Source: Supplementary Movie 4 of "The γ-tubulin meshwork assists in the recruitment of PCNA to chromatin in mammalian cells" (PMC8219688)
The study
The authors use human U2OS osteosarcoma cells to ask whether γ-tubulin has a role in where PCNA, a DNA replication and repair protein, is found in the cell. They lower γ-tubulin levels or mutate it, and follow PCNA biochemically and by microscopy.

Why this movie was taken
It follows a living cell during S phase. Endogenous γ-tubulin is depleted with a TUBG1 guide RNA (Cas9) and replaced by a guide-resistant mutant γ-tubulin, in which three residues of a putative PCNA-interacting motif (Q429, I432, Y435) are changed to alanine. The cell also expresses the cell cycle chromobody, an RFP-tagged nanobody that binds endogenous PCNA; the frames supplied look greyscale, brighter meaning more reporter signal. Single panel, with no clock or scale bar seen in the frames supplied. Images were taken every 5 min; the file has 235 frames, but whether each is one time point is not stated. Supplementary Movie 3 is the counterpart with non-mutant γ-tubulin.

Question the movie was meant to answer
How does the PCNA reporter signal in the cell change over time, in place, brightness and pattern, when γ-tubulin carries this mutation?

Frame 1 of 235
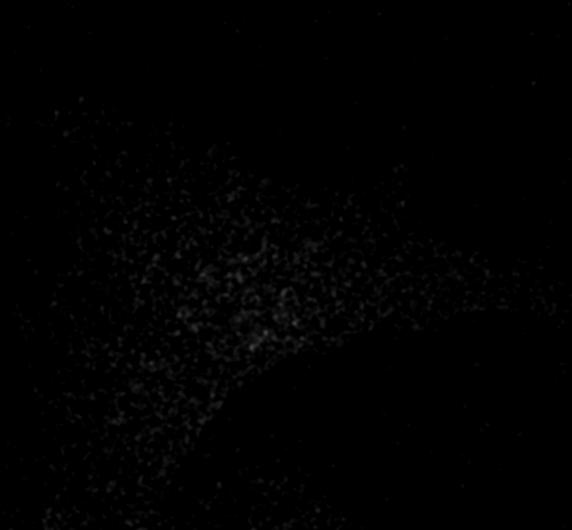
PCNA is a ring-shaped clamp that slides on DNA and tethers polymerases and repair enzymes to it. In S phase, cells load PCNA at replication forks, so in other mammalian cells a PCNA reporter shows many fine nuclear foci early, then perinuclear and perinucleolar patches, then fewer large foci late. γ-Tubulin is best known for nucleating microtubules at centrosomes, but a nuclear pool has also been described. Here this U2OS cell carries γ-tubulin with its putative PCNA-interacting motif disabled, testing whether that motif helps PCNA reach or stay at chromatin. The RFP chromobody follows endogenous PCNA, although unbound nanobody also contributes signal.

At the start, the spread, adherent cell shows very weak reporter signal, visible only after strong brightening. Fine grains fill the cell body and its tapering extensions, densest in the central region where the nucleus probably lies. No sharp nuclear outline, dark nucleoli or distinct replication foci stand out, so this frame alone cannot place the cell within S phase. The grains are close to noise level and should not be counted as replication sites. PCNA may be poorly concentrated in the nucleus, but low reporter expression or an optical section skimming the cell below or above the nucleus would look similar.

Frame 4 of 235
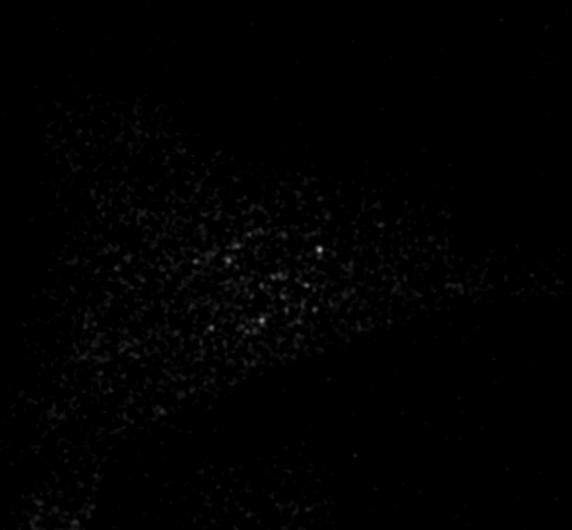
The cell begins to gather PCNA at a few discrete sites in its central region, while the rest of the reporter stays faint and spread through the cell body. Bright spots there rise from about three to about thirteen, and at least five of the later ones keep their arrangement between the last two frames, apart from a small shared shift. That makes pure noise unlikely. PCNA clamps collecting at the first replication sites would look like this, although no nuclear border is visible yet, so vesicles or a nucleus drifting into focus are not excluded. At 5 min per frame only 15 minutes have passed, so the S-phase stage stays open.

The cell is also remodelling its shape. The lower extension narrows and its free edge shifts, whereas the central body stays put. This is probably ordinary actomyosin-driven protrusion and retraction at the adhesions, and nothing here ties it to the γ-tubulin mutation.

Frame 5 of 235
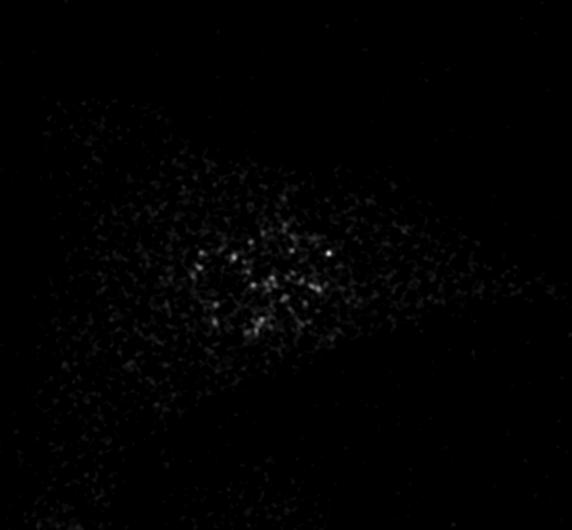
PCNA is gathering at more discrete sites in the central, likely nuclear, region: about twenty compact spots now stand out there, nearly twice as many as one frame ago, while the surrounding cytoplasm keeps its faint, even grain. At least four of the brighter spots, including the brightest one at the region's edge, match spots in the previous frame after a small shared shift. New spots have appeared beside them, some around a darker patch that could be a nucleolus.

In other mammalian cells, clusters of forks form PCNA foci that last many minutes, so replication foci at the start of S phase are the likeliest reading, and the mutation would then not prevent focus formation. The spots have been increasing for several frames with no matching change in the cytoplasm, which favours real loading over a single focus jump, though some refocusing may add to it. Reporter-containing vesicles or aggregates above the nucleus are still possible. The foci are too few and dim to assign an S-phase stage.

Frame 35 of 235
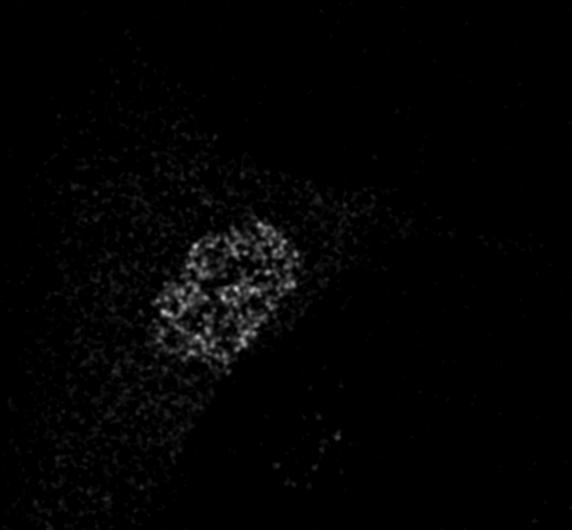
PCNA is now concentrated across the whole nucleus in a dense mesh of fine foci, while the cytoplasmic reporter rises far less. The sparse spots seen earlier lay inside what is now a clear nuclear outline, so the vesicle or aggregate reading looks unlikely. The foci multiplied first and were most separate in about the first third; they then crowded into a finer, more even pattern as mean nuclear signal roughly doubled, leaving dark gaps that are probably nucleoli.

In other mammalian cells, many small foci that spare nucleoli mark early S phase, as clamps load at numerous forks. At 5 min per frame this took about 2.5 hours. The cell carrying non-mutant γ-tubulin in Supplementary Movie 3 passes through much the same spotted-to-dense sequence, so the mutated motif does not abolish the start of nuclear PCNA focus formation. A few dimmer frames along the way are probably focus or scan fluctuation.

The cell's free edge has drawn in beside the nucleus, whose long axis has turned by roughly 40 degrees, probably through cytoskeletal tension. A loose cluster of bright granules with no visible cytoplasm enters the space beyond that edge and approaches it, probably part of a neighbour that makes little reporter.

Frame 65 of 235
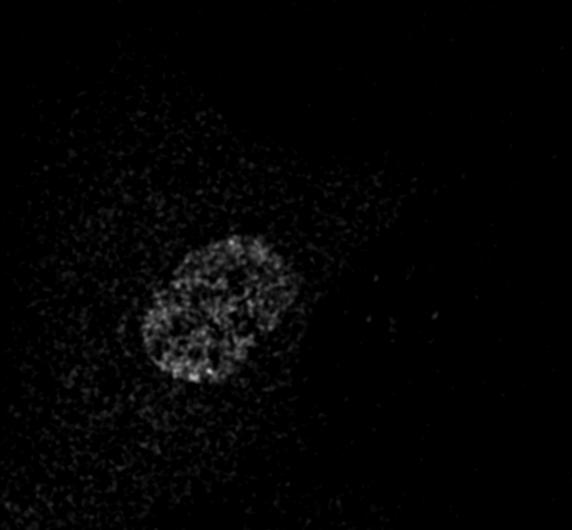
PCNA keeps accumulating in the nucleus through most of this interval and then levels off: mean nuclear signal rises by about half early on, while the foci lose contrast and grade into a finer, more continuous mesh. A dark gap near one nuclear pole, probably a nucleolus, stays in place with PCNA strands around it. Rising signal with softening foci is what increasingly crowded forks would give, as in early S phase, and it argues against clamps simply being unloaded. More unbound PCNA or reporter in the nucleus could add to it.

Two isolated frames, including the current one, are suddenly dimmer, with a bright frame between them. The cytoplasm dims in step, so these are focus or scan fluctuations. A brighter cluster at one nuclear pole appears only in the last frames, too briefly to call a late-replication patch. At 5 min per frame about 2.5 more hours have passed without perinuclear or perinucleolar patches.

The free edge has spread outward again, restoring cytoplasm beside the nucleus, and the cluster of granules outside moves along just ahead of this edge. The nucleus's indented outline has rounded, probably as cytoskeletal tension eased.

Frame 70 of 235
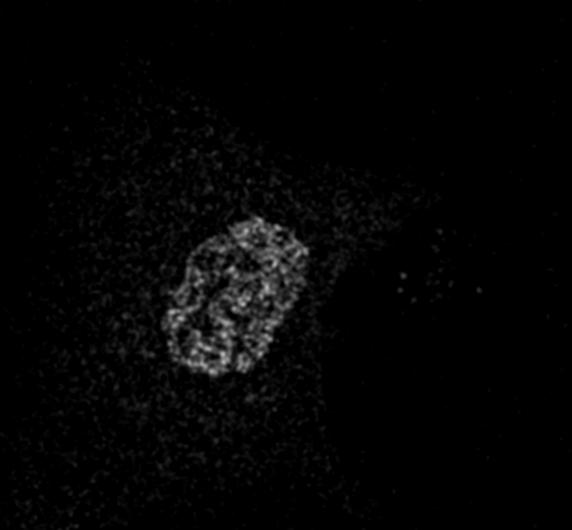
PCNA remains spread through the whole nucleus at the level reached before the two dim frames, and it holds there, so the dips did not mark any loss of PCNA. The cluster at one nuclear pole blends into the surrounding mesh, so it was not an emerging late-replication patch.

PCNA now forms short, connected strands around several dark, probably nucleolar, gaps, with a fairly continuous edge. Clamps lining replicating chromatin near the envelope could sharpen that edge, but the optical section may simply cross the nucleus better; the edge is clear only in the current frame. With no lasting perinuclear or perinucleolar foci, nothing shows a move beyond the early-S-like pattern over these 25 minutes.

The nucleus looks narrower and is notched on one side, a shape that comes and goes, probably through cytoskeletal tension or slight tilting.

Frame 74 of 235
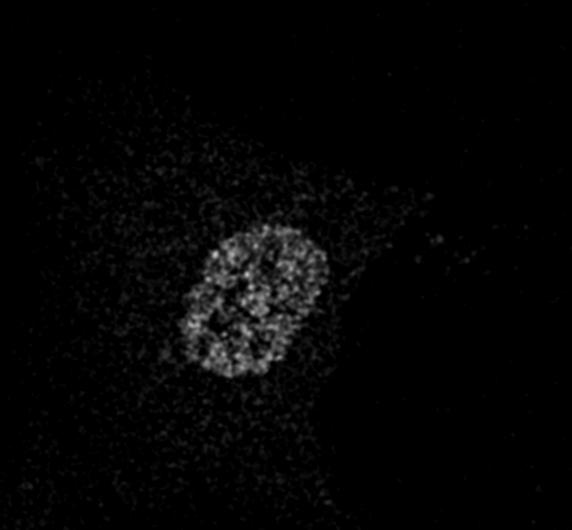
PCNA keeps its early-S-like arrangement: fine foci fill the nucleus with no lasting perinuclear or perinucleolar accumulation. The connected strands break into a more granular texture, but the signal brightens, dims and partly recovers between neighbouring frames, so this is more likely a change in optical section or noise than clamps loading or unloading. The sharp nuclear edge I noted last time does not persist, which weakens the idea of PCNA lining chromatin at the envelope.

At least one dark gap, on the notched side of the nucleus, recurs at about the same place as the nucleus moves, supporting a nucleolus that PCNA spares. A bright focus beside it lasts for two frames but is no longer clear now, too brief to mark a stage change.

The nucleus broadens, its notch softens, and it shifts slightly toward the cell's concave free edge, which shifts the same way. The cell body and nucleus are probably moving together, though stage drift could contribute.

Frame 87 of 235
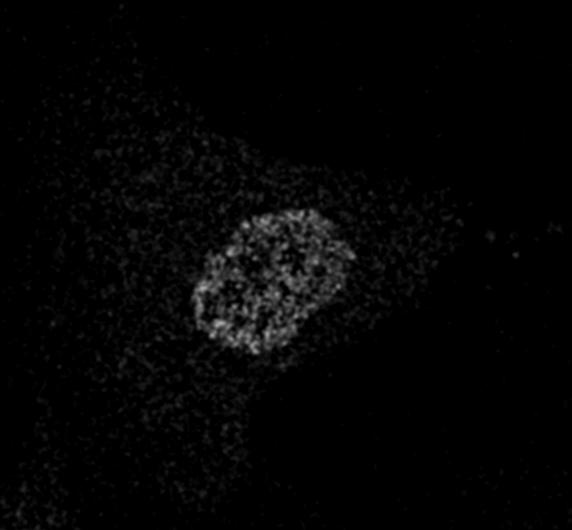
The cell keeps PCNA spread through the whole nucleus in an early-S-like pattern while it reorganises around that nucleus. The coarser clumps seen at the start give way to a finer mesh within the first third of the interval and do not clearly return. Forks becoming more evenly distributed could do this, but overall brightness falls and partly recovers along the way, so focus or noise may contribute.

PCNA is often slightly stronger along the rim at the nuclear pole away from the lateral extension. This could hint at peripheral chromatin replicating, but no discrete perinuclear patches form. The probable nucleolus near that pole remains a dark gap through most of the interval. Another 65 minutes pass without a clear S-phase transition. The non-mutant cell of Supplementary Movie 3 also still has a dense, even pattern this long after its foci first appear, about 7 hours, so persistence alone is not yet a sign of delay.

The lateral extension widens and lengthens as the free edge below withdraws, and the cluster of bright granules outside stays just beyond its tip and moves off with it. The nucleus shifts and tilts its long axis toward that extension, probably pulled by cytoskeletal forces.

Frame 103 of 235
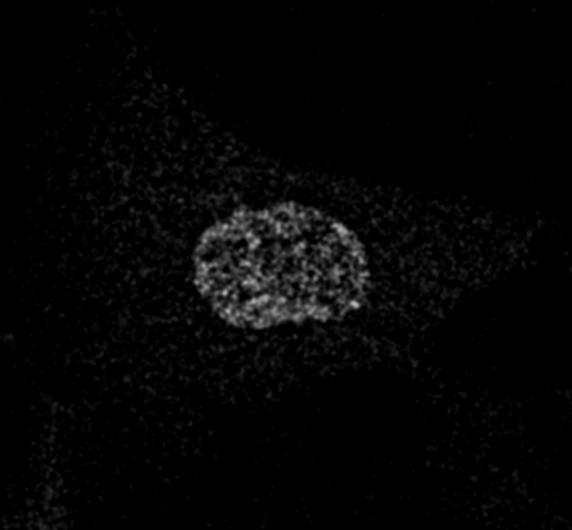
The cell keeps PCNA in its early-S-like arrangement while the nucleus turns its long axis almost parallel to the lateral extension. The turn is gradual, the extension lengthens with it, and cytoplasm fills in under that side of the nucleus as the lower extension withdraws. Traction from the growing extension, passed through the cytoskeleton, probably turns the nucleus.

PCNA still forms a fine, crowded mesh, with one brief dip in brightness that recovers. The probable nucleolus near the pole away from the extension shifts as the nucleus turns, as a real gap would. PCNA looks stronger around that gap partway through, but this does not last, so it is not convincing perinucleolar replication. A denser PCNA band along the nuclear flank facing the free edge, and bright rim foci at the opposite pole, are clear only in the current frame. They could begin a mid-S peripheral pattern, but tilt or focus explains them equally well. If each frame is one time point, about 80 more minutes have passed without a secure transition.

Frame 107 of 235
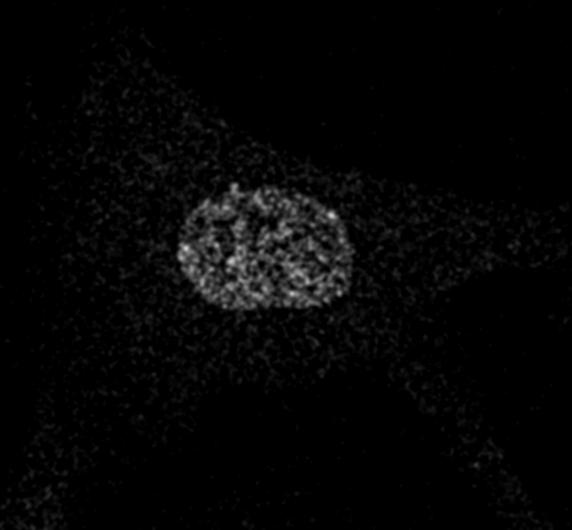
The cell keeps PCNA in a fine mesh across the nucleus, and the two hints of a mid-S peripheral pattern from my last note weaken. The dense PCNA band on the flank facing the free edge loosens into the general mesh. One rim focus is lost within a single frame, while others fade and return, as flicker or slight tilt would produce.

The probable nucleolus near the pole away from the lateral extension stays dark, though its outline varies. A strand of PCNA recurs on its inner side throughout. This could be chromatin replicating beside the nucleolus, but it is barely stronger than the mesh, so early S remains the safer reading. The small bud on the nuclear outline sharpens from a shoulder already beside the notch, so a local fold of the envelope is more likely than new PCNA recruitment.

The lateral extension keeps lengthening, while the nucleus moves away from the concave free edge, probably as cytoskeletal tension redistributes. A narrow process now reaches the cell's lower edge from below. It condenses out of the faint cytoplasm of what looks like a neighbour entering there, so the two cells are probably touching rather than this cell sending out a new arm.

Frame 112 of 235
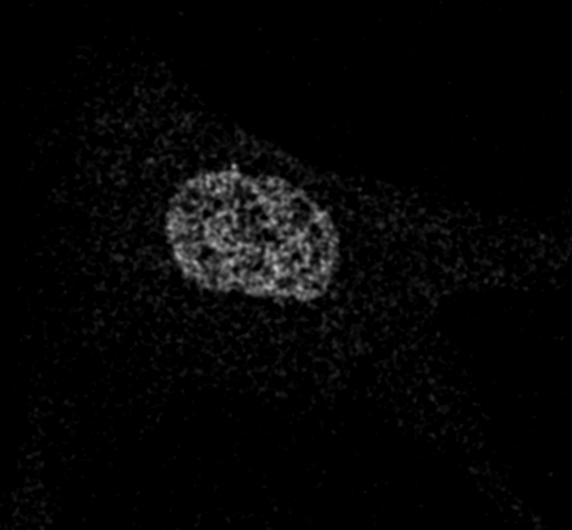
The cell stays in its early-S-like state, with PCNA spread through a fine, crowded mesh and no lasting peripheral or perinucleolar patches over 25 minutes. The rim foci at the start and a bright pair near one pole are each lost within a frame. One focus on the flank facing the lower free edge lasts about two frames, then blends into the mesh. A fairly continuous PCNA rim appears midway, but the interior evens out again, so a slightly different optical section is likelier than peripheral replication.

The PCNA strand beside the probable nucleolus loses its identity, and the gap itself is harder to trace, weakening the case for local perinucleolar replication. The nuclear bud fades and returns in the same place, still fitting an envelope fold passing through focus.

The cell keeps its contact with the process that meets its lower edge, probably a neighbour's. The lateral extension swings slightly toward that side, and the nucleus tilts the same way while edging away from both, probably under cytoskeletal tension.

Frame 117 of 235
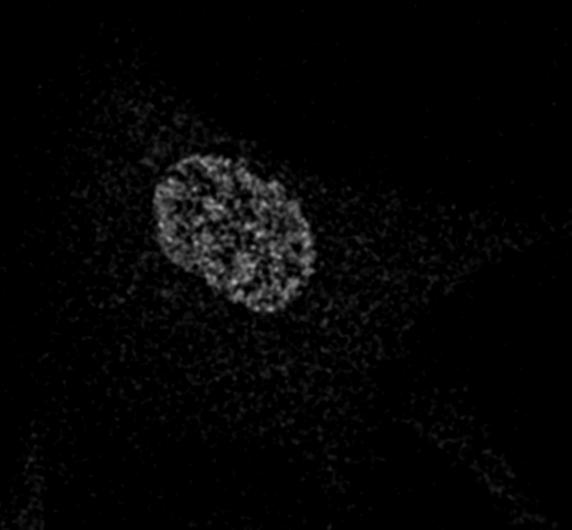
The cell is turning its nucleus away from the lateral extension, so that its long axis now points more toward the place where the neighbour's process meets the lower edge. The turn, a little over 20 degrees, runs in one direction through the interval. Meanwhile the lateral extension tapers, the free edge between it and that contact opens out, and cytoplasm spreads below the nucleus. The nucleus earlier aligned with this extension as it grew, so its turning as the extension narrows fits a shift in cytoskeletal traction, though that force is inferred. A shallow dent forms on the flank facing the lower free edge midway and stays, probably because the envelope yields to the same tension.

PCNA keeps its fine, crowded mesh. A denser cluster beside the dent appears, fades and returns without becoming discrete foci, so local folding or focus could explain it as well as replication. The envelope bud sharpens once and is then lost, still fitting a fold. No S-phase transition is evident.

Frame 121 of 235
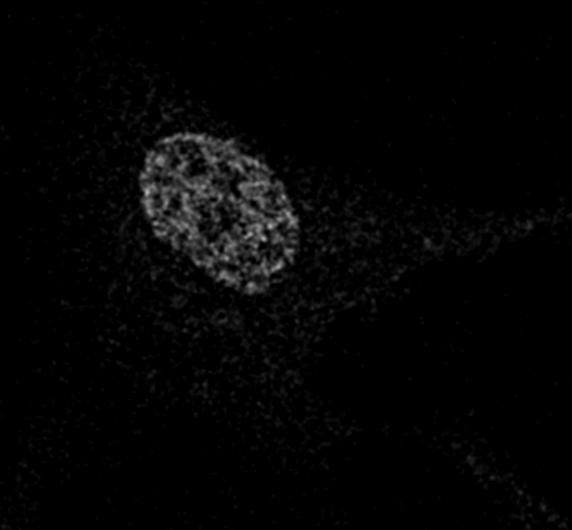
The cell is withdrawing cytoplasm from between its lateral extension and its lower side. The free edge there moves inward throughout the interval and cuts a deep concavity toward the nucleus, leaving the extension as a narrower arm. As it does so, the process that had met the lower edge separates from this cell, which supports its belonging to a neighbour, and the cell keeps only a short corner of its own there. Actomyosin contraction along the unattached edge, strung between adhered points, probably drives the withdrawal; loss of contact with the neighbour may have helped. The nucleus drifts away from the edge, most in the last step, which fits cytoskeletal pulling or pushing, though stage drift could add to it.

The dent on the lower flank largely smooths out in the current frame, so the envelope was deformed reversibly rather than lastingly, as I had implied. The PCNA cluster beside it disperses as well, weakening the case for local replication.

PCNA still forms a fine mesh, now around clearer dark gaps near the nuclear pole away from the lower side and in the centre. The gap near the pole is visible in the last two frames and is probably a nucleolus crossing the optical section. With no lasting peripheral or perinucleolar foci, the early-S-like pattern holds.

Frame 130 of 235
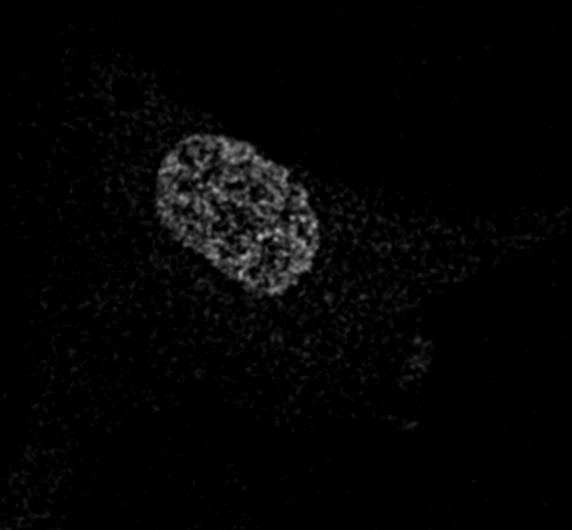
The cell reverses its retraction and pushes cytoplasm back into the concavity between the lateral extension and the lower side. The recess stays open until about midway, then the free edge advances and ends in small, brighter ruffle-like patches, probably actin-driven. The neighbour's process thickens into a bright rod, pulls away and is gone from view before the spread is complete. Its departure may have freed space for the edge, but that is a guess.

The nucleus barely turns. Its lower dent returns and fades again, fitting a compliant envelope.

PCNA stays in a fine nuclear mesh. Individual bright rim foci change between frames, and the gaps I called clearer nucleoli do not persist. The mesh has now lasted nearly eight hours. This is not unusual here: the non-mutant cell of Supplementary Movie 3 stays dense for about as long before its pattern changes. Unbound nuclear PCNA made grainy by noise is only a partial explanation, because part of the fine pattern repeats from frame to frame as the nucleus moves, as bound PCNA would.

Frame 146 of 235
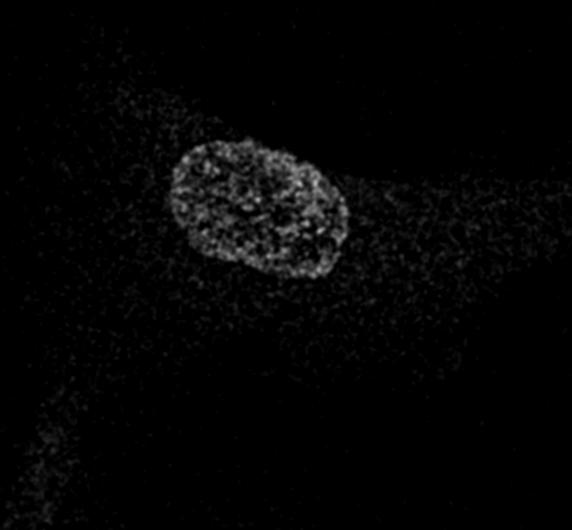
The cell shifts its spreading from the lower side to the lateral extension, and its nucleus turns with it. The small ruffle-like patches are gone within the first third, so that advance did not last. Cytoplasm then thins beneath the nucleus and leaves a concave edge, while the lateral extension broadens. The nucleus turns steadily until its long axis lies closer to this extension, and moves toward it in the last steps. This again fits traction passed through the cytoskeleton, although that force is inferred.

PCNA stays enriched throughout the nucleus. A bright rim midway soon evens out, but the nuclear half nearest the extension holds somewhat brighter grains in the last frames, and these look sharper and more separate now. Forks clustering there could produce this, as could tilt or focus. Part of the mesh repeats between frames, so some PCNA is probably held on chromatin, but no large patches form. About 12 hours have passed since foci first appeared; at that age the non-mutant cell of Supplementary Movie 3 already shows a beaded rim and patches by its nucleoli. The contrast suggests slowed or altered progression here, from one cell of each kind.

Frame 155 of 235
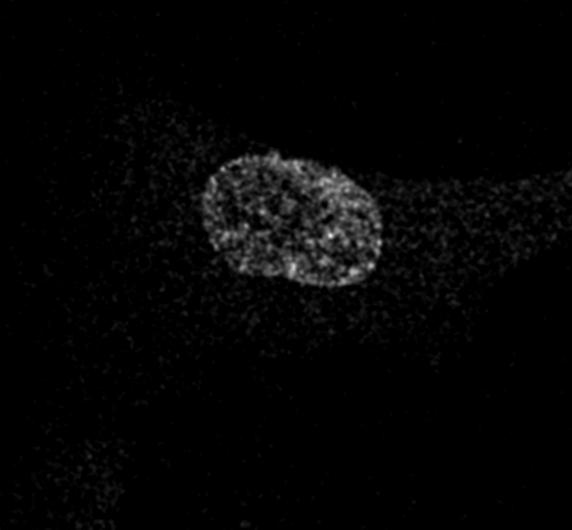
The cell carries its nucleus toward the lateral extension and turns its long axis further in line with it, continuing the earlier rotation. Cytoplasm withdraws along the extension's lower edge, leaving a narrower arm. Redistributed cytoskeletal traction probably drives this, although stage drift could add to the displacement. Below the nucleus, a thin process fades and a brighter, blunt patch of cytoplasm takes its place, with a gap between it and this cell, so it may belong to a neighbour.

The nuclear flank facing the lower free edge develops a small notch about midway that persists to the current frame. A brighter PCNA spot recurs beside it, but an envelope fold could concentrate the signal there without replication. The bud on the opposite flank also returns, again fitting a fold.

PCNA stays nuclear throughout. The bias toward the half nearest the extension evens out midway, then returns in the last frames, so the separate grains I noted were not a steady progression. The rim is becoming more continuous against the interior, a change that is slight but general. Peripheral replication or a better-centred optical section could give it. Another 45 minutes bring no secure S-phase transition.

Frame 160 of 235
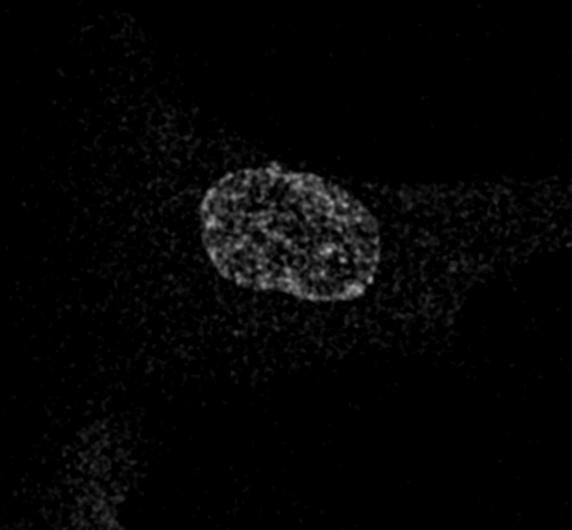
The cell keeps its lateral extension and its nucleus stops rotating; the nucleus's small downward shift is shared by the extension's edges, so stage drift could account for it. A faint process on the upper side reaches farther out. The patch of cytoplasm below gains reporter signal from frame to frame and ends dense and sharp-edged. It is brighter than this cell's own cytoplasm and separated from it by a gap, so a neighbouring cell moving in is more likely than this cell building up its own tail.

The notch and the bud on the opposite flank keep their places on the nucleus, supporting lasting envelope deformations over replication sites.

PCNA remains enriched throughout the nucleus. The continuous rim weakens in places, and a patch on the flank near the extension brightens midway and then disperses. Two interior spots stand out now, one close to an earlier bright spot's position, but it cannot be followed in between. These 25 minutes bring no secure S-phase transition.

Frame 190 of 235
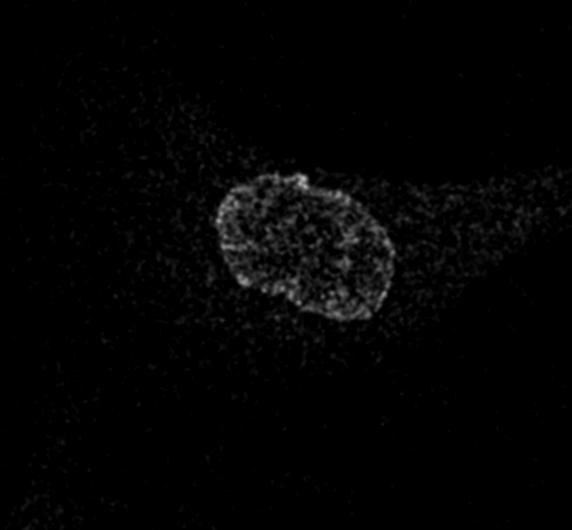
PCNA's distribution within the nucleus is shifting: the interior mesh dims by roughly a third, while a thin rim, already visible at the start, keeps most of its signal and stands out more and more. The rim recurs through the whole interval, about 2.5 hours, and part of its pattern repeats over at least 15 minutes, so it is no flicker. The cytoplasmic reporter near the nucleus hardly dims, so bleaching alone does not explain the interior loss. In other mammalian cells, forks replicate peripheral heterochromatin in mid to late S [PMC3447815], so clamps may persist there as interior forks finish. Yet the rim stands out chiefly because the interior fades, and the large patches by the nucleoli that the non-mutant cell of Supplementary Movie 3 forms are missing. A section closer to the nuclear mid-plane would also sharpen the edge.

The bright patch below the cell withdraws early and only briefly returns, as a passing neighbour would. The lateral extension's lower edge withdraws, and the nucleus drifts one way then back, tilting slightly. Its bud and opposite notch sharpen, fitting persistent envelope folds under cytoskeletal tension.

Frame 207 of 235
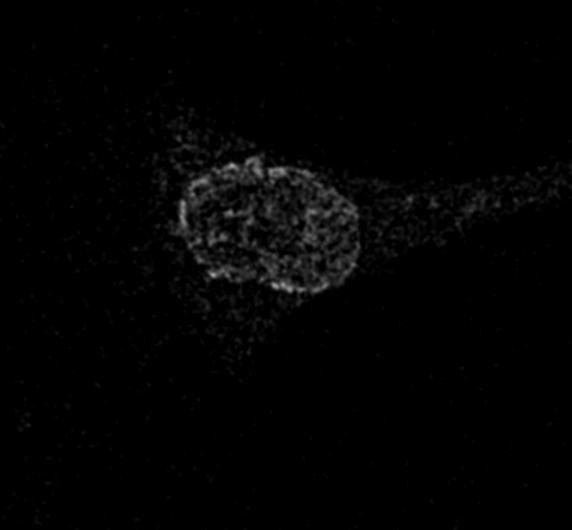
PCNA keeps its rim-enriched arrangement for about 85 more minutes, at more than twice the interior level, so the rim is no passing flicker. A patch on the lower flank beside the notch brightens by mid-interval, lasts through several frames, then flattens into a brighter rim segment. Parts of the rim now look beaded, with bright points that partly recur over 15 minutes. Forks in peripheral heterochromatin could produce this, but the patch sits at a known fold, and interior clusters change between samples; the current strands around darker, possibly nucleolar, gaps appear only now. PCNA held at the nuclear edge without active replication is therefore still possible.

The cell meanwhile narrows its lateral extension steadily into a thin arm and draws cytoplasm in around the nucleus. Over the last 20 minutes or so the nucleus moves away from this arm in successive steps and turns its long axis more in line with it. The arm shifts far less, so stage drift cannot explain the movement. Probably actomyosin contraction or loss of adhesion on that side pulled the cell body away.

